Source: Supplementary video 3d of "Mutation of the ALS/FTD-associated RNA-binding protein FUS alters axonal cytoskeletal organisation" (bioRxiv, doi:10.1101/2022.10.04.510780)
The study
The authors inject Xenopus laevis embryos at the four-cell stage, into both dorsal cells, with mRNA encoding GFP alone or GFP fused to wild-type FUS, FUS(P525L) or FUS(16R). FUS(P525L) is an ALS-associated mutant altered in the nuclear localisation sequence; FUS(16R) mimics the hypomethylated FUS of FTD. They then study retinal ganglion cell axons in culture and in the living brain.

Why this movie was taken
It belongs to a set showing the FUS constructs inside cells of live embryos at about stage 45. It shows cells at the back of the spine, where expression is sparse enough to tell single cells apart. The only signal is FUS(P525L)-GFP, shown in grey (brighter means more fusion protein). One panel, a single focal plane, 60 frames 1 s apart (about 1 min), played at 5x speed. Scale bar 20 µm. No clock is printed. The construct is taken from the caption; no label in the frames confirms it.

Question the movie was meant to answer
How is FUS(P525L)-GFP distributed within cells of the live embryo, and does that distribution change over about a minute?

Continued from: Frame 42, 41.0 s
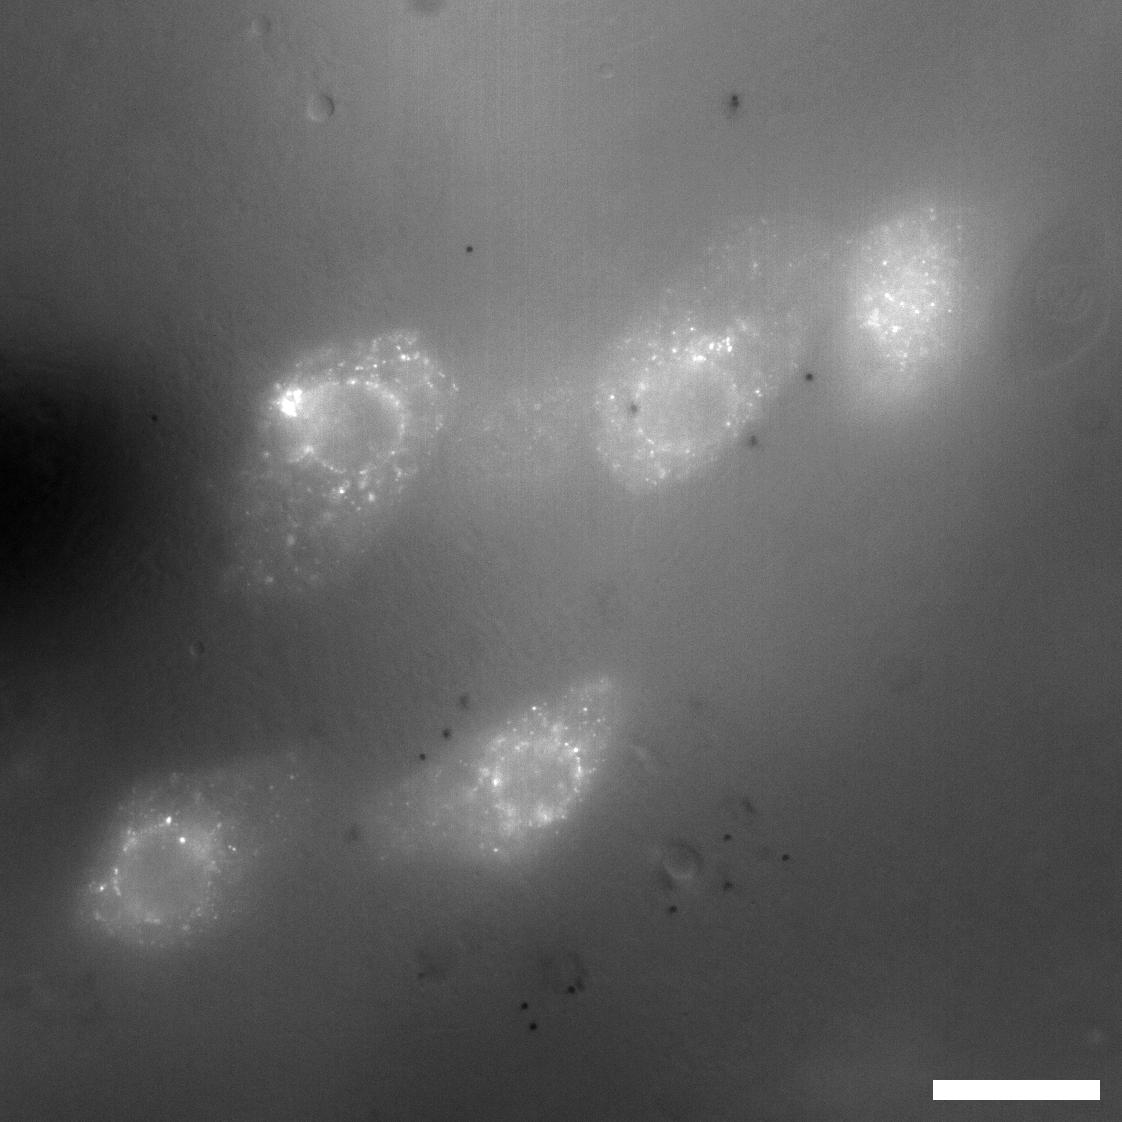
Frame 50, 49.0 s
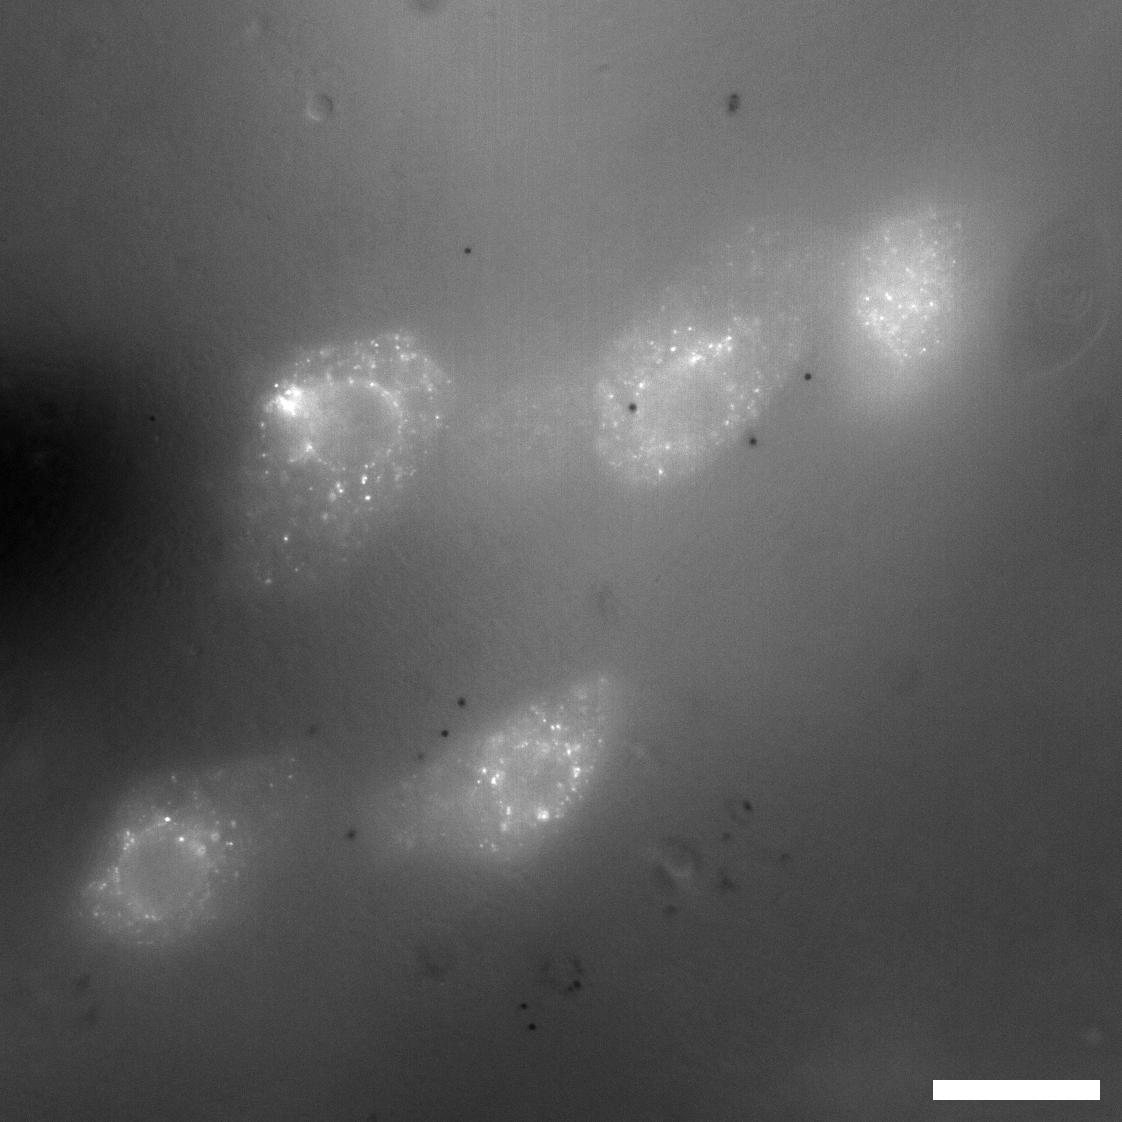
The puncta carrying FUS(P525L)-GFP again appear as a three-dimensional shell around the nuclei, not just a ring. From 44 s a different layer of tissue comes into focus, fully by 46-48 s: dark specks by the upper middle and lower right cells sharpen while others blur. The upper middle nucleus loses its clear rim, the lower two nuclear outlines narrow, and puncta show across the lower right nucleus. These puncta are probably in cytoplasm above or below the nucleus, so I wouldn't read them as new nuclear condensates. By 49 s the tissue is already moving back.

This is the layer seen at 3-6 s, so the two visits can be compared. Roughly 55-75% of puncta seen then have a counterpart in nearly the same place some 42 s later, against 80-90% from one second to the next. Most puncta are therefore long-lived and confined. Below the nucleus of the cell with the large mass only about half match, so that group has been reshuffled within an unchanged overall pattern.

The same shift makes the large mass look broader and hazier toward its nucleus, with small puncta around its outer edge, so it extends in depth. It stays beside the nucleus; in other cells, misfolded protein can collect near the centrosome, but nothing here identifies that site. The cells show no net nuclear entry or exit, and I see no convincing directed run or fusion.

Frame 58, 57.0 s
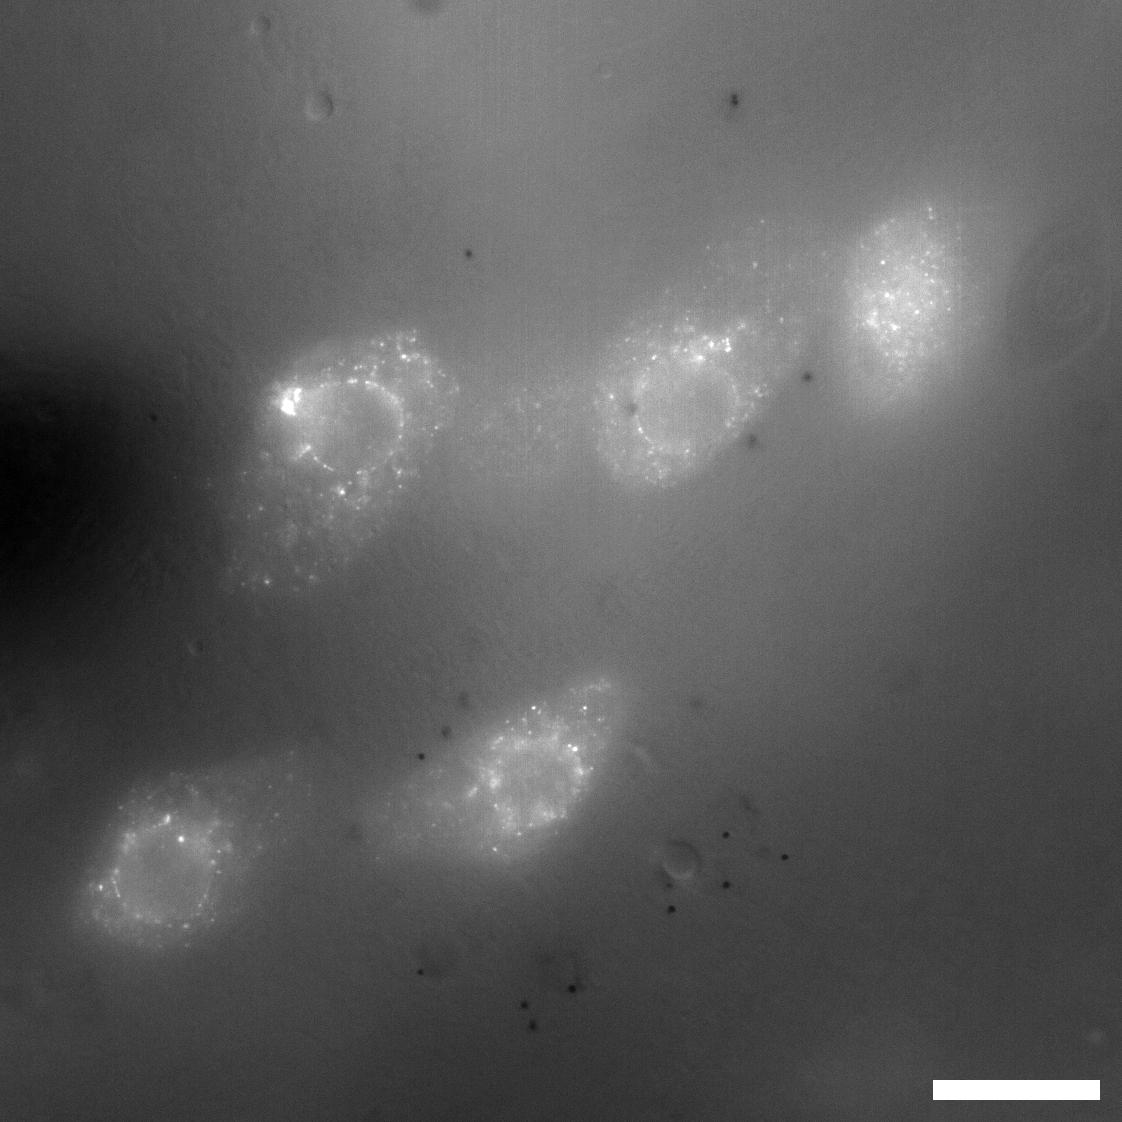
The cells support the shell reading a second time: as focus returns, mostly between 48 and 51 s with a further sharp step at 53-54 s, the puncta lying across the nuclei of the upper middle and lower right cells give way to beaded rims around smoother interiors. Dark specks beside these cells change sharpness in step, so the puncta were probably cytoplasmic ones above or below the nucleus that have left the focal plane, not nuclear condensates dissolving. The lower right interior remains hazy, so a few nuclear puncta can't be excluded.

The large mass is compact again beside its nucleus and resolves into two or more lobes, and fine puncta reappear between the two left upper cells, so neither was dispersed or lost. The pattern then holds from 54 to 57 s.

Over nearly a minute, these cells keep much of their FUS(P525L)-GFP in persistent cytoplasmic puncta. Nuclear and cytoplasmic signal decline together by about 5-20%, probably through bleaching, and their ratio barely changes, so there is no visible net nuclear exchange. I saw no fusion or directed transport. Without a wild-type comparison or molecular exchange measurement here, neither the mutation's effect nor the puncta's fluidity can be judged.

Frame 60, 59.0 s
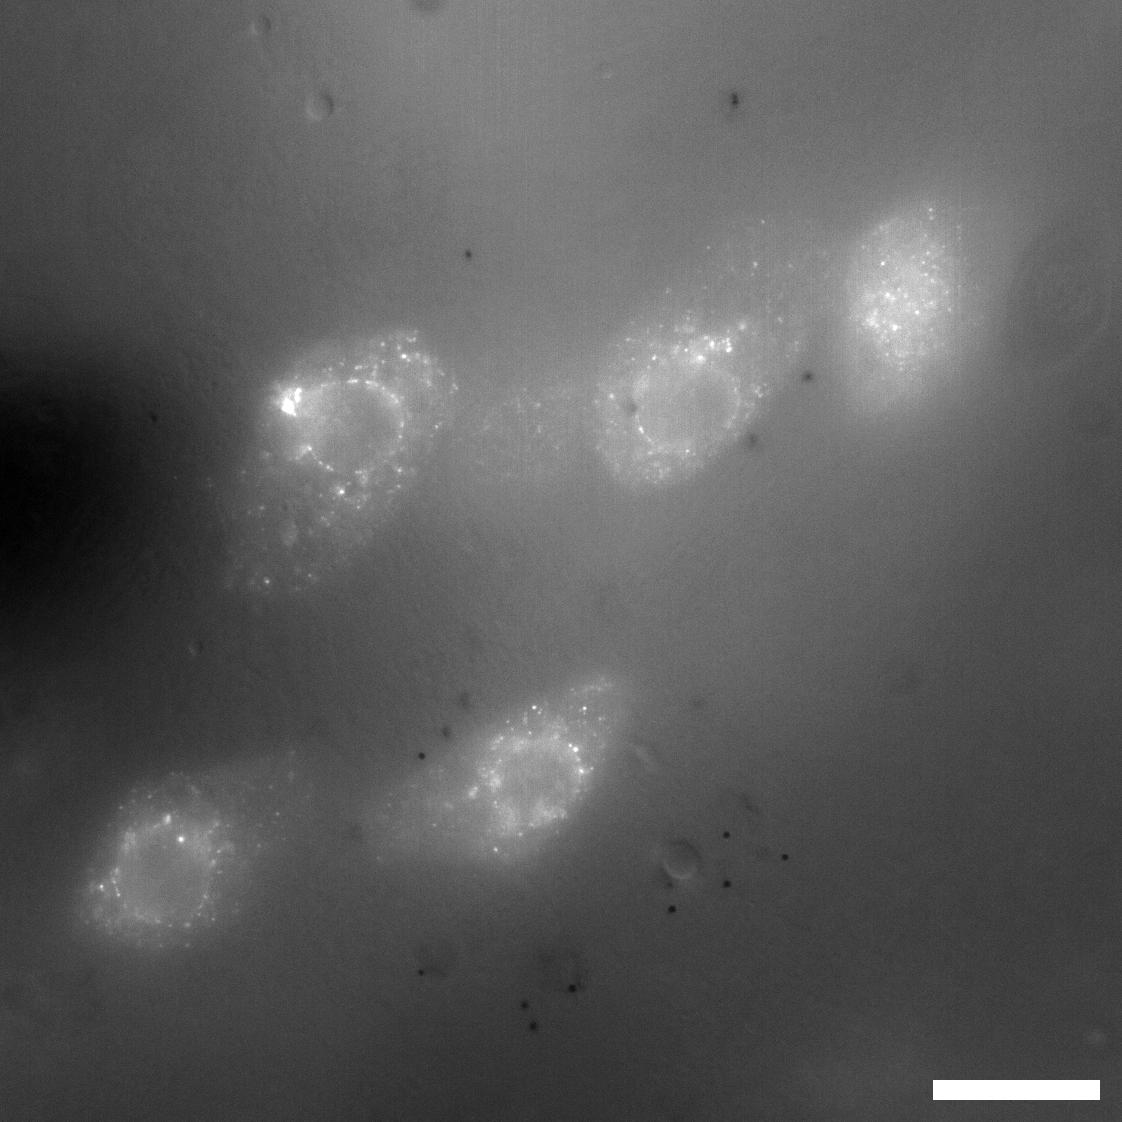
The cells end the minute with FUS(P525L)-GFP still in cytoplasmic puncta ringing smoother nuclei. The large mass and the brightest puncta in the lower cells keep their places, and I see no clear directed run or fusion.

Focus barely changes over these last two seconds, so little of what differs needs a depth shift to explain it. The beaded rims persist, and the lower right nucleus keeps a smoother upper interior with a hazy lower part. A few nuclear puncta there still can't be excluded.

In the cell with the large mass, a faint, hazy patch 2-3 µm across lies in the cytoplasm below the nucleus and brightens slightly by 59 s. It was already there at 57 s, and a similar patch has been visible in the same spot at several earlier times, so it isn't new condensation. It could be an out-of-focus cluster of puncta or an organelle holding fusion protein. Puncta around it and nearer the nucleus still shift slightly while those in the other cells hale less mobility hold their arrangement.

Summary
FUS normally shuttles but sits mainly in the nucleus, carried in by transportin; in other systems, P525L weakens that import (PMC3466232). Here, five cells in a live tadpole hold much of their FUS(P525L)-GFP in the cytoplasm, as puncta crowded around nuclei. Four nuclei are outlined, smoother and dimmer than the punctate rim but about as bright as the cytoplasm farther out; the fifth cell's is not visible. One cell also keeps a large, lobed bright mass beside its nucleus.

From 0 to 59 s, this arrangement persists. The mass and the brightest puncta in the lower cells stay in place, suggesting crowding or tethering. Most visible changes follow tissue moving through focus: it visits a second layer at 3-6 s and again at 46-48 s, and settles into the rim plane by 54 s, as dark specks change sharpness in step. In that layer nuclear outlines narrow and puncta overlie nuclei, so the puncta probably form a shell around them. Comparing the two visits, roughly 55-75% of puncta are still in nearly the same place after about 42 s. Puncta below the nucleus of the cell with the mass rearrange faster, even in steady focus. No clear transport, fusion or net nuclear exchange was visible.

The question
The movie answers much of it. FUS(P525L)-GFP is substantially cytoplasmic and punctate around smooth nuclei, best seen at 17, 33 and 57 s, and the overall distribution doesn't visibly change in a minute. Nuclear and cytoplasmic signal fade together by about 5-20%, probably by bleaching, with a nearly constant ratio. The 49 s frame looks different because another depth is partly in focus; the earlier pattern then returns.

Finer dynamics are only partly resolved, since movement through a single plane can mimic puncta forming or dissolving. Out-of-focus haze means the true nuclear share is uncertain. Stable positions don't exclude balanced exchange of molecules. Companion movies 3a and 3e, whose constructs I couldn't confirm, include nuclei far brighter than their cytoplasm, unlike any here, but without identified wild-type FUS or GFP alone the pattern cannot be attributed to the mutation.

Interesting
1. Beaded signal lines several nuclei (33 and 57 s). FUS(P525L) might gather near the envelope, in condensates or on perinuclear organelles. I'm fairly confident of the location, not the identity. Co-imaging a nuclear-envelope marker with ER, lysosome and stress-granule markers would test this, with uninjected siblings controlling for autofluorescence.

2. One cell of five holds a large, persistent juxtanuclear mass, resolving into two or more lobes from about 17 s. It could be an aggresome-like deposit, clustered puncta or a lysosomal store. Its persistence is clear; its nature is a guess. Centrosome, p62 and lysosome markers, FRAP and microtubule disruption could separate these, and counting more cells would show whether it follows expression level.

3. Most puncta are nearly caged, moving about 0.1-0.2 µm in 8 s, but those below the nucleus of the cell with the mass move roughly 0.3 µm. Looser cytoplasm, or attachment to moving organelles, might explain this. I'm fairly sure of the difference, less of its size, which rests on few tracks. Fast image stacks with organelle markers, then microtubule disruption, would test it.

4. The lower left nucleus looks smooth at 33 s while its cytoplasm is punctate. Nuclear RNA might keep FUS soluble, or nuclear concentration might simply be too low. I'm moderately sure of the contrast, not its cause. Confocal stacks with a nuclear marker, then forced nuclear import and RNA-binding mutants, would test both ideas.

